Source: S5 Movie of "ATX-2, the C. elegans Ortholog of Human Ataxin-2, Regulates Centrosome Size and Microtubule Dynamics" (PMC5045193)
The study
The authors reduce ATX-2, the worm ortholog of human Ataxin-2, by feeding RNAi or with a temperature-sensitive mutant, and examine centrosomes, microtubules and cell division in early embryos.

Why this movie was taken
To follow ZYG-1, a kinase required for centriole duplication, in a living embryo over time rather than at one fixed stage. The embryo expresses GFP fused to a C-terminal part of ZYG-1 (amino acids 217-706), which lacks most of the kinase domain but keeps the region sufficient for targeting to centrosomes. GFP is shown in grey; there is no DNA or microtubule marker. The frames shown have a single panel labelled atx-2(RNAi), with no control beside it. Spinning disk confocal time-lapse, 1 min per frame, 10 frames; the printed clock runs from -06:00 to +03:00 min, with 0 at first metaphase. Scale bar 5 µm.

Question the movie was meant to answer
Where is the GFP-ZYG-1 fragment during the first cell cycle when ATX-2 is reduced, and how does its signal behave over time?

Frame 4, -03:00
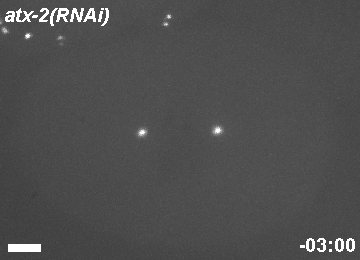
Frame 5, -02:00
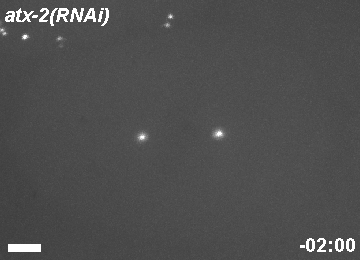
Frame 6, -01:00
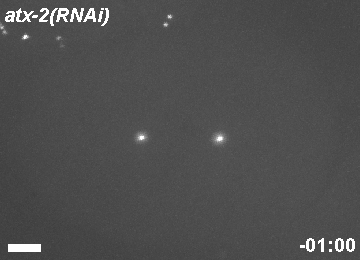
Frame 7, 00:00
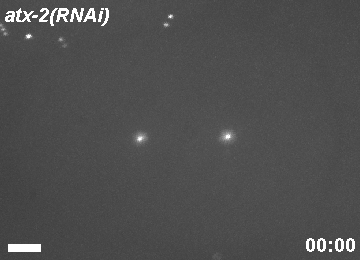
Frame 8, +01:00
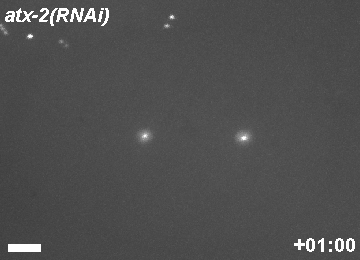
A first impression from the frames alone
ZYG-1 fragment forms a persistent core plus a halo that keeps growing through envelope breakdown and spindle lengthening. Seen: compact foci at -06:00 to -04:00 gain a faint halo from -03:00, before the nuclear shadow collapses. The halo widens to about 3 µm at the probable posterior pole by +03:00, around a bright core. Earlier measurements put the total signal at roughly double (posterior) and 1.7-fold (anterior) by +02:00. Foci in the probable neighbouring embryo stay compact, so a general display change is unlikely. Known: ZYG-1 acts at centrioles, so a large pericentriolar pool is not its expected main site. Inference: under atx-2(RNAi) the targeting region may bind expanding pericentriolar material, perhaps because fragment supply or stability is raised. This panel has no control, and cores are saturated.

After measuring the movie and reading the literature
Centriole kinase fragment halo grows around centrosomes
In worm embryos with little ATX-2, a fluorescent piece of the centriole kinase ZYG-1 builds up as a growing cloud around each centrosome as the cell divides, but normal embryos show a smaller version of the same cloud and the authors already plotted it.

What cannot be tested here comes first: there is no PCM marker, no photobleaching and no raw stack, so the identity of the halo is inferred and its mechanism is open.

The observation holds in 2 of 2 centrosomes of one embryo. Each begins as a compact spot and gains a surrounding cloud. Light 0.6-1.7 µm from the centre rises fourfold on the right by +3 min and fourfold on the left by +2, while the inner sum changes little; the right cloud reaches about 3 µm. Blank cytoplasm gives 61 ± 139. The rise is clear by -3 min, and the nuclear shadow is lost between -2 and -1, so the order the reader reported is right. Total light rises 1.65-fold and 1.7-fold by +2; the left cloud then falls at +3.

Defocus does not explain it. Blurring the early right spot cannot raise the ring to its final value, and any blur that comes close empties the core, which stays bright. Background is steady and a neighbour's focus stays tight.

The interpretation is partly right. A pericentriolar pool is the best reading, but its growth is not a consequence of losing ATX-2. In S6, 2 of 2 control centrosomes rise from about 720 to about 1750, though only about 1.4-fold from the first frame, when control foci were clipped; 2 of 2 atx-2(ne4297) centrosomes rise from about 1900 to about 7200. Both panels return to compact, paired foci by +5 to +7. The stronger evidence is the paper's own: control insets in Fig 4C show haloes, and the PCM curve in Fig 4D, n=5-7, climbs about twofold in control and 1.5-fold in RNAi, from a level about twice as high. The reader's refuting condition, growth in controls, is met for the specificity claim; ATX-2 sets the amount.

More fragment supply is disfavoured, since cytoplasmic signal is slightly lower. A larger platform is favoured: SPD-5, gamma-tubulin and above all SPD-2 rise at atx-2 centrosomes. SPD-2 as anchor is my inference, untested.

The closest separate paper I opened, on CK2, measures the same fragment in the same compartments and finds 1.5-fold more PCM signal after kin-3(RNAi). Nothing in the core finding is new.

One caveat survives. The cloud is seen with a transgenic fragment; endogenously tagged ZYG-1 is centriolar and undetectable at metaphase. Whether full-length ZYG-1 forms such a cloud is open. The finding is real and already published: low interest.

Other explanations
(1) Defocused core light, about 3% as main cause. For: the paper says atx-2(RNAi) centrosomes often lie in different planes and the left core dims at +1 and +3. Against: blurring the early right spot gives a ring of at most about 5700 with the inner sum down to about 1300, and even a spot with 800-level hidden peak gives 8409 with inner sum 1873; observed 9496 with 4095, and left 7685 with 3810. The simulation blurs Gaussians in 2D and does not model the true optics. (2) Display or gain change, about 2%: background 78-82 and neighbour foci stay compact. (3) Raised fragment supply or stability, about 10% as contributor: cytoplasmic GFP is slightly lower in atx-2(RNAi); local translation is discussed by the authors and not ruled out. (4) Growth specific to ATX-2 loss: contradicted by controls. (5) Fragment or overexpression artefact enlarging the halo, about 40% as contributor, untested: transgene pie-1-gfp-zyg-1 C-terminus, endogenous tag centriolar.

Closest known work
PMC5045193 (source; opened): same finding, with controls and n=5-7. PMC5278433 (opened; text only, figure not viewable): same 217-706 fragment filmed over the same period and quantified as centriole, PCM and cytoplasm; 1.5-fold more PCM-associated signal in kin-3(RNAi); differs in gene, and centrosomal SPD-2 and gamma-tubulin unchanged. PMC5289615 (opened): PP1-pathway loss raises centriolar endogenous ZYG-1; no halo described in the passages returned. PMC6823436 (abstract opening only): Plk4 cryptic polo box condensates; different scale and organism. Peters 2010 and Shimanovskaya 2014, the construct papers, not read. Left as new: nothing in the core finding; only the loss of the halo after +2 min, visible in S6 but outside the Fig 4D plot.

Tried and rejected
Two-Gaussian core/halo split with clipped pixels masked: core and halo trade off and the split jumps between frames, so it is not used to separate pools. Absolute comparison between S5 and S6: different display, not attempted. S6 control fall from clipped to faint foci between -7 and -5: focus or stage unknown, so both baselines are reported. S6 ring values after +4 contaminated where paired centrioles fall in the ring. Right/left difference as biology: rejected, focus differs.

